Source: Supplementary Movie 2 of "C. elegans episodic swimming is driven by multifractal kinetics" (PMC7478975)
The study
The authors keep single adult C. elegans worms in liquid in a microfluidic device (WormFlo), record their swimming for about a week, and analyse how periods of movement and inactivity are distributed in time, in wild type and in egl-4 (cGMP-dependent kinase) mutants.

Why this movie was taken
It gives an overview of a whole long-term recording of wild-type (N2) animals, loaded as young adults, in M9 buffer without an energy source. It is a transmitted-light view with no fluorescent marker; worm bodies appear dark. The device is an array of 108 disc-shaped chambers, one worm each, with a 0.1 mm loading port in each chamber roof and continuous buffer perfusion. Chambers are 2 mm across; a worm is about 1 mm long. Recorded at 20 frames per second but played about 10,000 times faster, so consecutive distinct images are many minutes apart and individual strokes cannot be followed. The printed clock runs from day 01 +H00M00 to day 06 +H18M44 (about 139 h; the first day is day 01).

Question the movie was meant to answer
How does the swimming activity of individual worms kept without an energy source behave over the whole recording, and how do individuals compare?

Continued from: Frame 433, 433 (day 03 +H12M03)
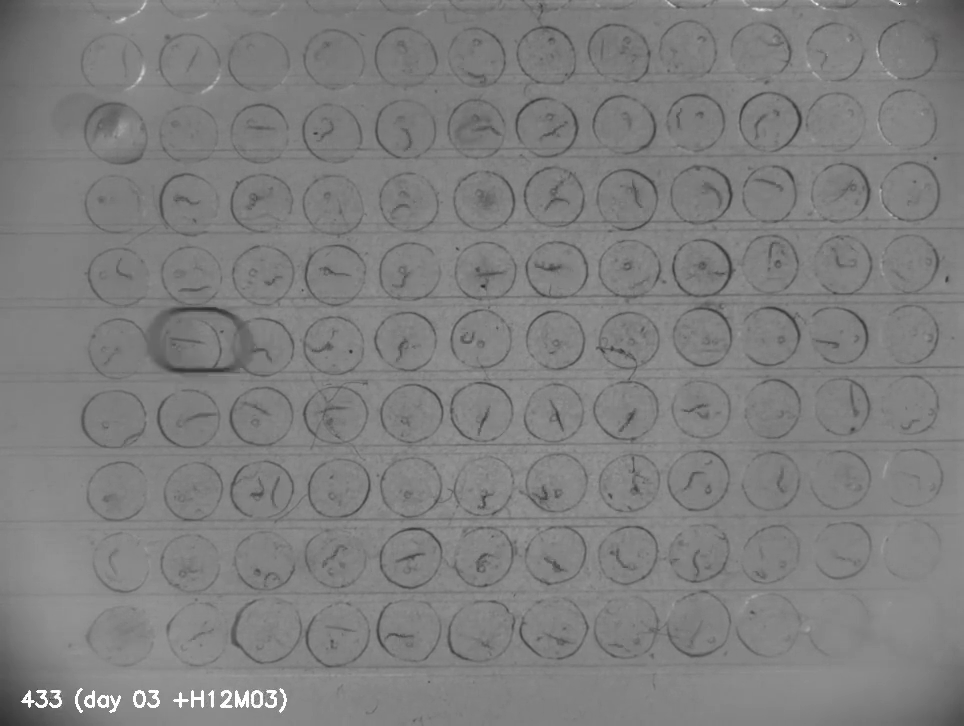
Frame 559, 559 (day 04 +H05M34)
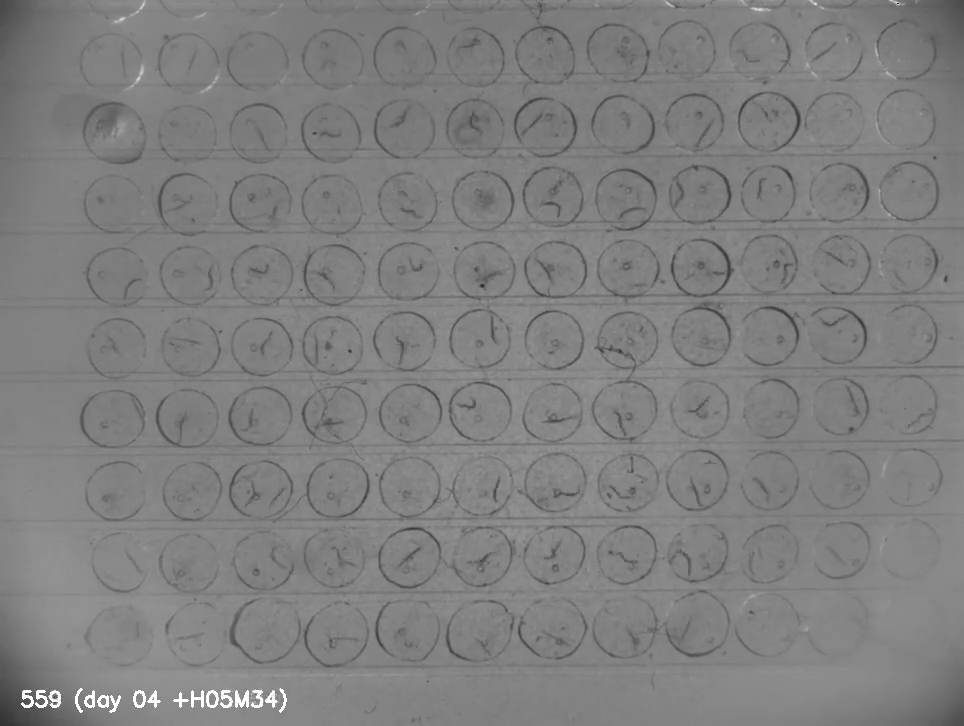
About half of the worms are still powering their body-wall muscles at about 77.5 hours without food. Some 50 of 102 animals change place or bend in nearly every 17-minute step: the fifth row's sixth worm uncurls from its ring, passes through S-shapes and ends straight near the wall. About 36 chambers now show almost no movement, so the decline is broad across the array, although it advances through separate individual stops.

The fifth row's fourth worm settles beside one wall, first arched and later straighter, and remains there for about 12 hours. The eighth row's fifth stays near one diagonal. Prolonged quiescence, declining muscle output or snagging could explain either; renewed wide-ranging movement would favour rest. The bottom-row fifth worm, which had been bending, loses its dark outline between about 70 and 76 hours and leaves diffuse smears, perhaps through decay or larvae hatched inside it.

The bubble over the fifth row's second worm clears, but that worm remains straight and in place. The sixth row's seventh worm continues to turn near its loading port. The second row's third, nearly still for over 30 hours, starts turning after a brief recording gap at day 03 +H17, so an external disturbance may have freed it. The sixth-row edge rod only tilts slightly.

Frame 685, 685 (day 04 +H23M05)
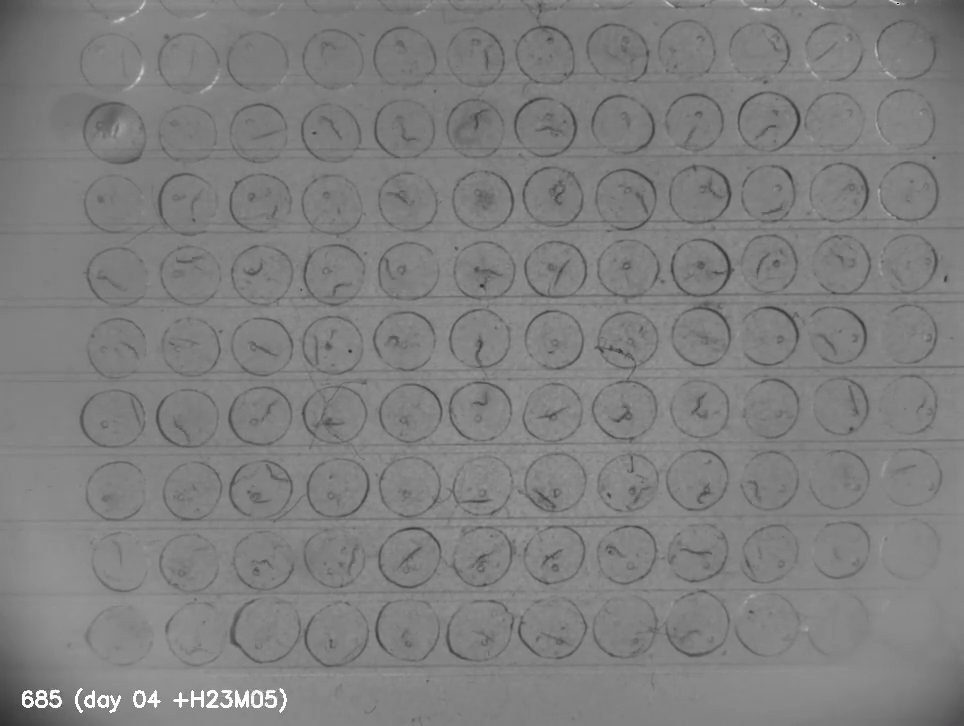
Reserves still support the motor circuits and body-wall muscle in many worms at about 95 hours without food, but more individuals are dropping into prolonged inactivity, each at its own time. Steady movers fall from about 50 to about 40 of 102, and some 44 chambers are almost motionless. The fifth row's sixth worm still changes bend and place at nearly every step, passing through a ring and S-shapes, so at least some starved animals keep strong muscle output.

By contrast, the fourth row's seventh worm takes up one diagonal position at about day 04 +H09 and stays there for at least 14 hours. The seventh row's sixth bends until about day 04 +H14, then lies straight along one wall, shifting slightly until about +H17 and not afterwards. The fifth row's fourth and eighth row's fifth worms stay put throughout, which makes short rests less likely. Such staggered stops suggest individual differences in reserves, damage or regulated quiescence, perhaps involving EGL-4; snagging or death cannot be excluded unless movement resumes. The fourth row's third worm shows a milder form, still bending but now holding one posture for spells of tens of minutes to hours.

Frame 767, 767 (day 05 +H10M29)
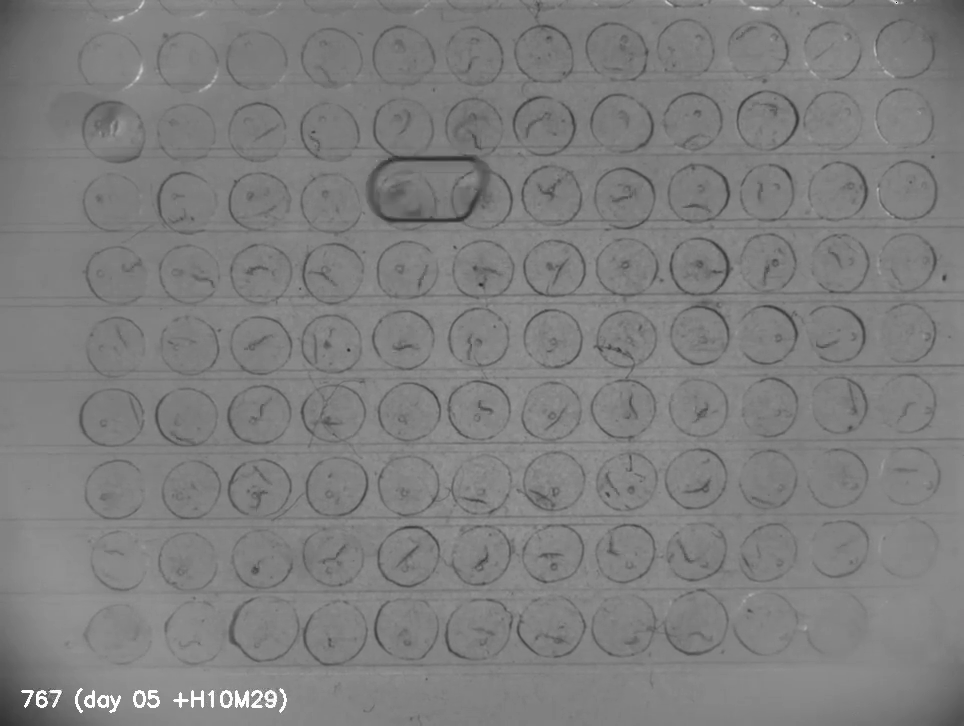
Many worms still produce strong, coordinated bends at about 106.5 hours without food, so their motor circuits and body-wall muscle are not exhausted. About 40 of 102 animals change place or bend in nearly every 17-minute step, as many as in the previous interval; the fifth row's fifth and sixth and the sixth row's sixth and eighth pass through hooks, arcs and S-shapes. Their reserves are probably lower by now, but these images do not measure them.

The population remains split. The fourth row's third worm holds one hooked posture for more than two hours, then at about day 05 +H00 bends again, a pause that is clearly reversible and fits quiescence. The fourth row's seventh, fifth row's fourth, seventh row's sixth and eighth row's fifth worms instead keep essentially their earlier positions for another 11 hours, which increasingly favours injury, snagging or death over ordinary rest bouts. The seventh row's seventh and ninth worms also stop, at about day 05 +H05. The sixth row's seventh pivots near its port until about then, without an obvious swimming bend, and afterwards holds its angle.

In the last two hours, a probable bubble covers the third row's fifth chamber and part of the sixth. The fifth worm had been reposturing until then, so any later arrest there would be confounded.

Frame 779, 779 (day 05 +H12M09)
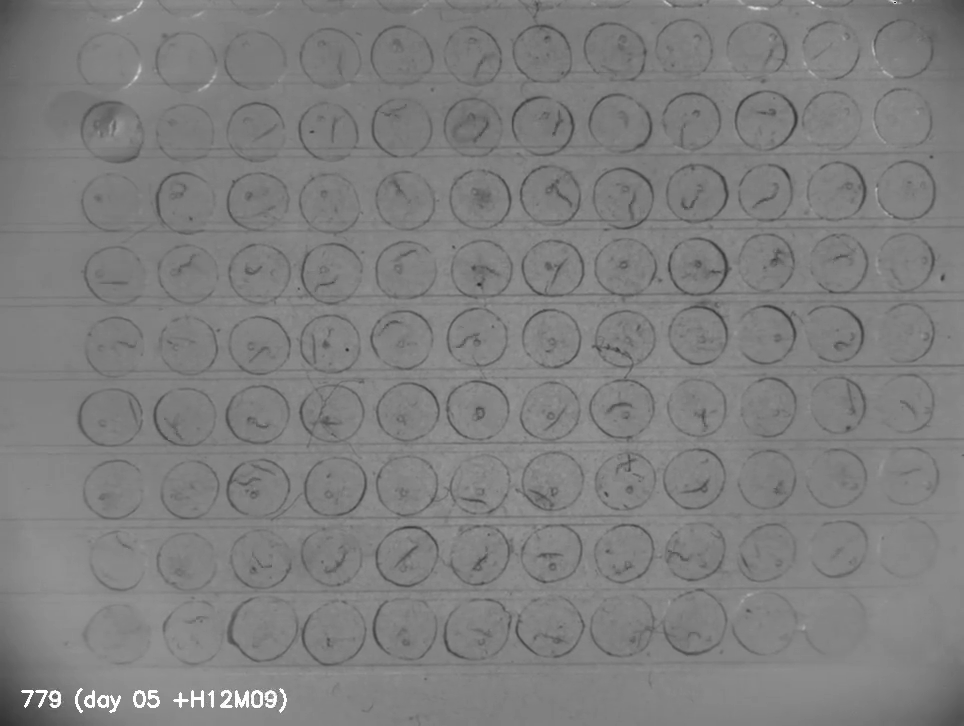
Motor circuits and body-wall muscle still work repeatedly in many worms at 108 hours without food. Samples are now about 17 minutes apart, and the fifth row's fifth and sixth and sixth row's sixth and eighth worms change place or bend at essentially every one. None of these shows an arrest spanning several samples, though shorter rests could be missed. The sixth row's sixth worm passes through S-shapes and hooks and ends coiled tightly by its port, so reserves, however reduced, still support strong bending.

The third row's fifth worm escapes its probable bubble without visible motor loss: the obstruction clears by the next sample, and the worm then repeatedly bends and moves. Its neighbour in the sixth chamber shows only a diffuse patch and cannot be scored.

The fourth row's seventh, fifth row's fourth, seventh row's sixth and eighth row's fifth bodies stay fixed. The sixth row's seventh now also holds its angle, so its earlier pivoting was intermittent. Injury, snagging or death remains likelier than brief rest.

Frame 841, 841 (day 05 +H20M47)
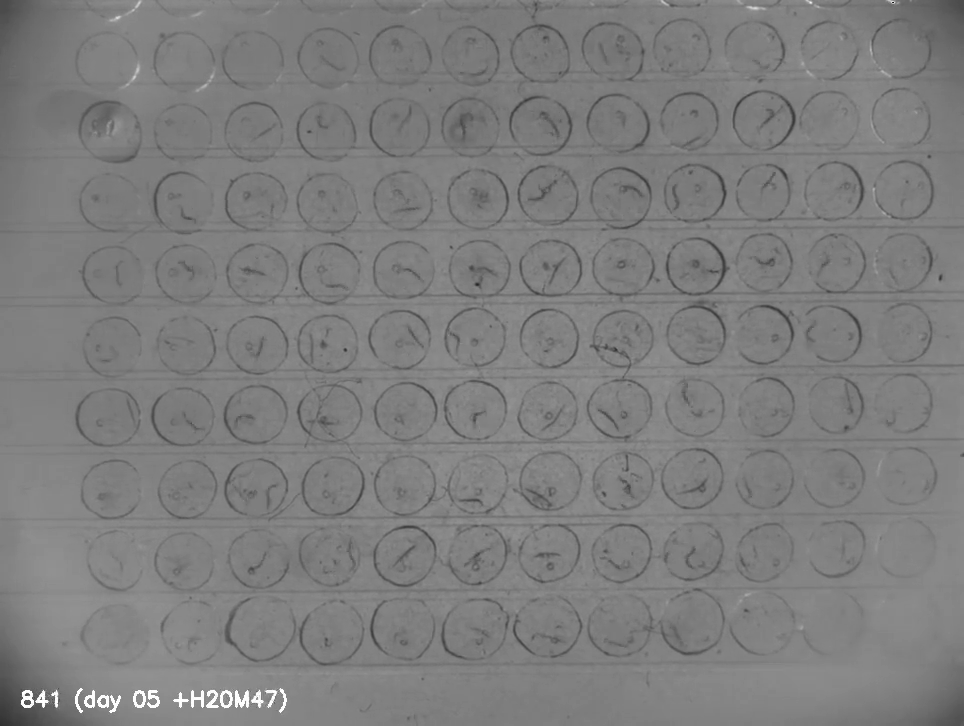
Body-wall muscle and its motor circuit are still working hard in a minority of worms after almost 117 hours without food. About 35 of 102 animals change place or bend in nearly every 17-minute step; the sixth row's sixth, eighth and ninth worms and the fifth row's sixth pass through hooks, arcs and S-shapes. Starved worms elsewhere are known to mobilise fat and recycle cell contents by autophagy, which probably supplies this ATP, though fuel is not visible here. A dozen others move only part of the time, including the second row's seventh, ninth and tenth, so long pauses are now entering animals that had been active at almost every step.

No sudden array-wide arrest appears, and the inactive bodies do not recover. The fourth row's seventh worm has now stayed put for about 36 hours, and the fifth row's fourth, seventh row's sixth and eighth row's fifth also hold position. The sixth row's seventh keeps its angle again. Because active neighbours share the same buffer, the cause is probably individual: death, injury, snagging or exhausted reserves. Without any return to swimming, reversible EGL-4-type quiescence looks a weaker explanation for these bodies.

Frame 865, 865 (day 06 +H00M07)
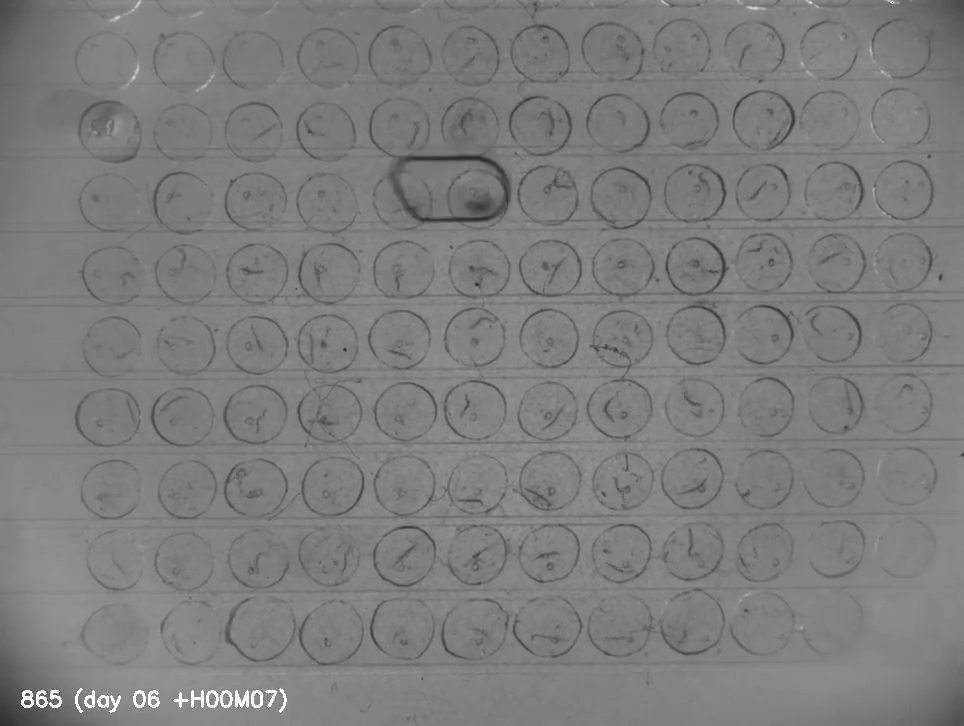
Many worms still have the neuromuscular drive and ATP for strong bends after 120 hours without food. With samples about 33 minutes apart, the fourth row's fifth, fifth row's sixth and sixth row's sixth and eighth worms change place or posture at essentially every one. The fifth row's sixth passes from an S-shape to a tight coil and back to arcs, while the third row's seventh swings from long bends into a coil at its port. Pauses shorter than the sampling remain possible.

The third row's fifth worm, which swam after its earlier bubble, now lies nearly straight in one place for at least 2.8 hours. A new probable bubble covers it only at the last sample, so this arrest came first; quiescence, failing reserves or delayed damage are possible, and only renewed movement would favour quiescence.

The fourth row's seventh body reaches about 39 hours without recovery, and the sixth row's seventh remains fixed too, so decline still looks individual rather than shared.

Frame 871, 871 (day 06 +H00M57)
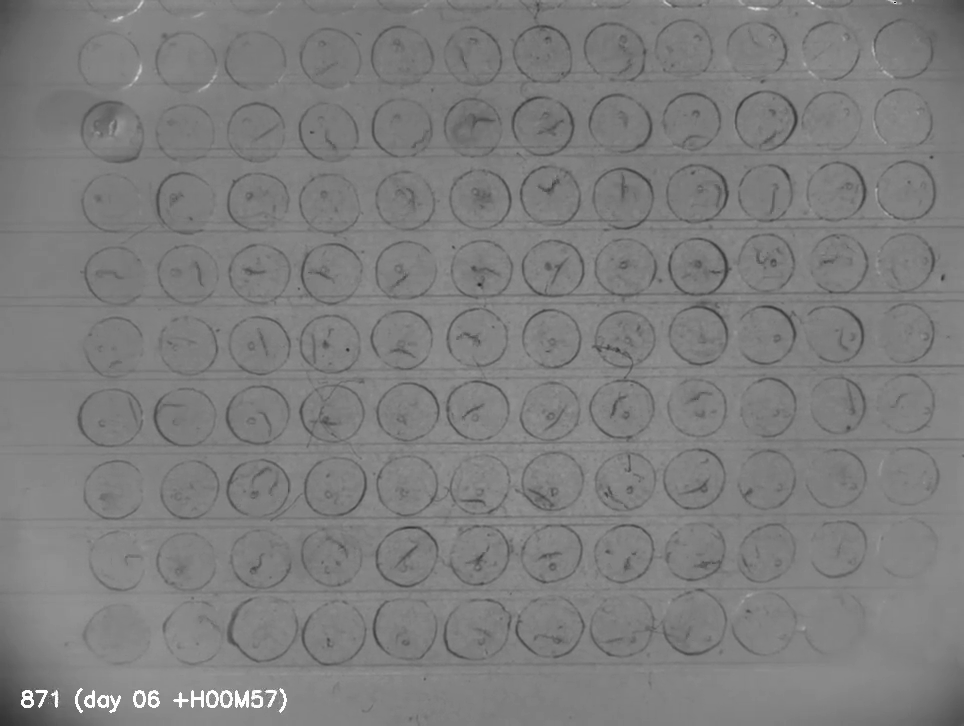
One long arrest now looks reversible. The third row's fifth worm remains nearly straight in the same place after the probable bubble clears, then between about +H00M40 and +H00M57 leaves that position and appears curved beside its port. The change from rod to arc favours renewed muscle activity over passive turning, and because it comes at least 17 minutes after the bubble cleared, the bubble's departure did not simply sweep the worm away. An inactive spell of more than three hours ending in bending fits quiescence better than death; EGL-4 involvement is only a possibility, and temporary weakness or snagging remains open.

At about 121 hours without food, the fourth row's fifth, fifth row's fifth and sixth, and sixth row's sixth, eighth and ninth worms keep reposturing between samples, so fuel still supports strong bends. The fourth row's seventh and sixth row's seventh bodies stay fixed, showing no comparable recovery.

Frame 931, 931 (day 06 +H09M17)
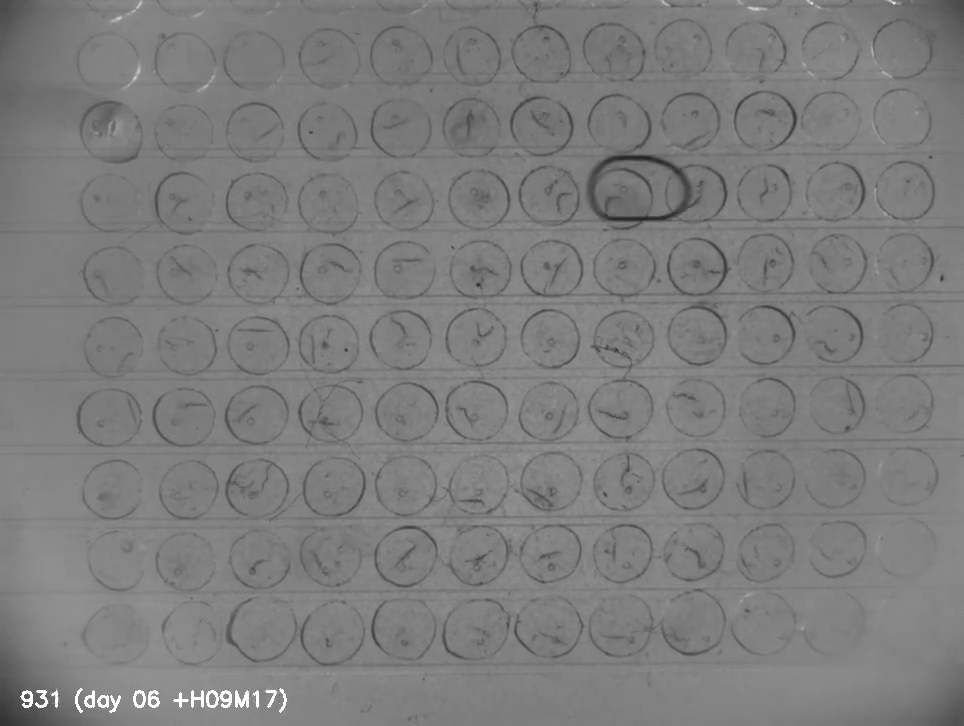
The third row's fifth worm has regained use of its motor circuit and body-wall muscle, but only in spells. After its arrest of more than three hours it changes posture or angle repeatedly over the next eight hours, with pauses of up to about 1.5 hours between, and in the last hour it hardly shifts. The long stop was therefore reversible, which supports quiescence or temporary weakness or snagging over terminal decline; EGL-4's role stays untested, since no mutant is shown.

At about 129 hours without food, some 30 of 102 animals still change place or bend in nearly every 17-minute step. The fourth row's fifth, fifth row's sixth, and sixth row's sixth and eighth worms pass through arcs, hooks and S-shapes, so their remaining reserves support coordinated bending. About 15 others, including the fourth row's third and the fifth row's fifth, move in only part of the steps, so resting is spreading among the survivors.

The fourth row's seventh body reaches about 48 hours without recovery, far beyond the reversible arrest, and probably marks death, damage or snagging. The sixth row's seventh only pivots slightly by its port, again possibly passively.

A probable bubble lies over the third row's eighth worm at the last sample. That animal was reposturing until then, so any subsequent stop would be confounded.

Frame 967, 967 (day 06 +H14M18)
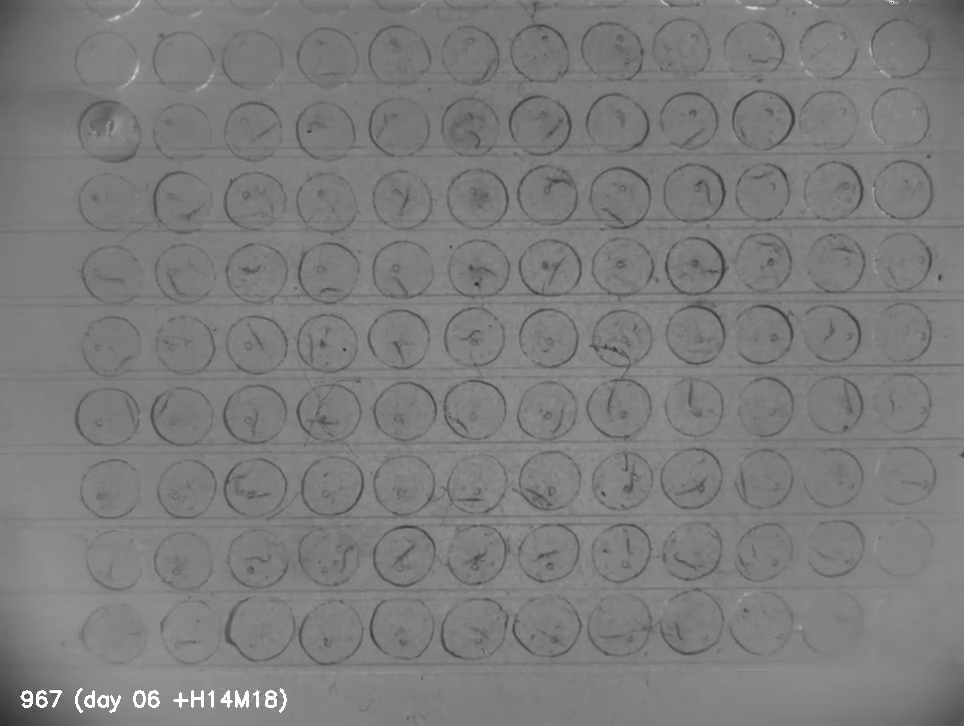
The third row's eighth worm keeps its swimming machinery intact after its brief encounter with the probable bubble. The obstruction is gone within about 17 minutes, and the worm then takes a different bend or place repeatedly, from arcs to a near-straight posture along its wall. If it was gas, it left no lasting oxygen or mechanical injury visible in its motor output.

At about 134 hours without food, the fifth row's sixth and the sixth row's sixth, eighth and ninth worms still change posture at almost every step, through hooks, tight bends and straight phases. Their remaining fuel, probably fat and recycled tissue, still supports strong muscle contraction, but only about 27 of 102 animals now move this steadily. Others show long pauses: the second row's seventh worm keeps one posture for about four hours, until about day 06 +H12, then bends and changes place, a second clearly reversible stop. The third row's fifth worm settles again at about the same time and hardly changes angle afterwards.

The fourth row's seventh body has now been still for about 53 hours, and the seventh row's sixth and eighth row's fifth also show no recovery. With active neighbours in the same buffer, these cases still look like individual death, damage or snagging rather than one shared exhaustion.

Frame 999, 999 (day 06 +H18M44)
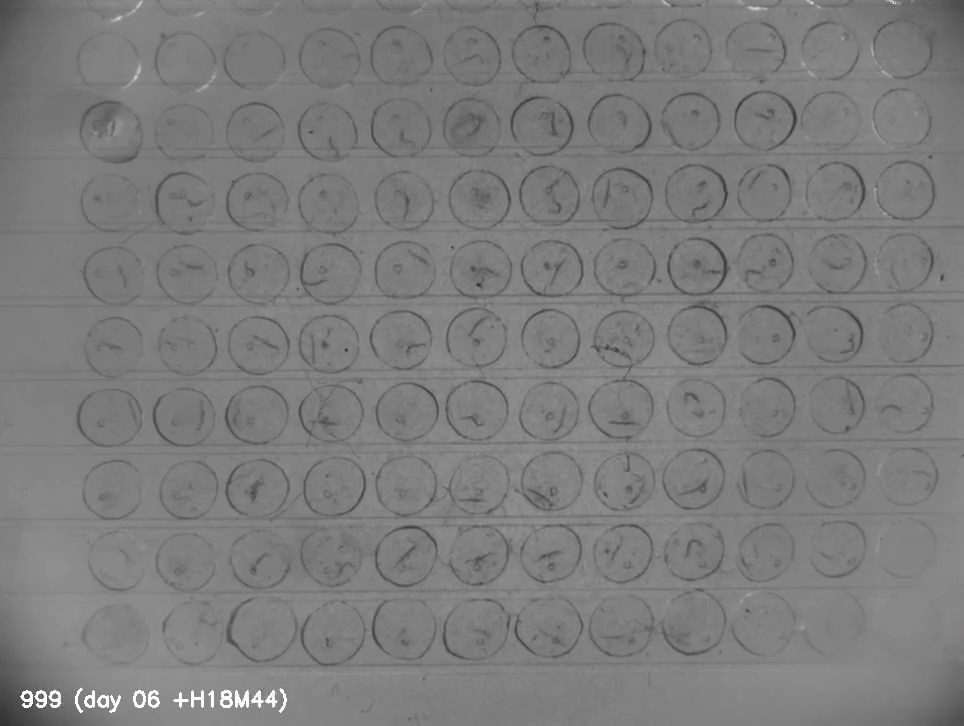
About a quarter of the worms still have working motor circuits and enough ATP for strong body bends when the recording ends, almost 139 hours after it began without food. Some 26 of the 102 animals that were moving at the start change place or bend in nearly every 17-minute step, about 18 do so only part of the time, and 58 chambers show almost no movement. The third row's seventh to ninth, fifth row's sixth and sixth row's sixth, eighth and ninth worms are among the active. The fifth row's sixth coils into a ring and then opens into arcs, while the sixth row's ninth passes through coils and hooks by its port. Fat and recycled tissue probably pay for this; active bodies look somewhat paler than at the start, which fits depletion but does not measure it.

The fourth row's seventh body reaches about 57 hours without recovery, and the sixth row's seventh, seventh row's sixth and eighth row's fifth also stay put, probably through death, damage or snagging. The third row's fifth, which recovered once, now keeps nearly one posture for most of the final hours, so it has either entered another long rest or is failing. Activity therefore ends individually, with no shared endpoint. How each active worm divides its time between swimming and quiescence needs the full-rate recording, and EGL-4's role needs the mutants.

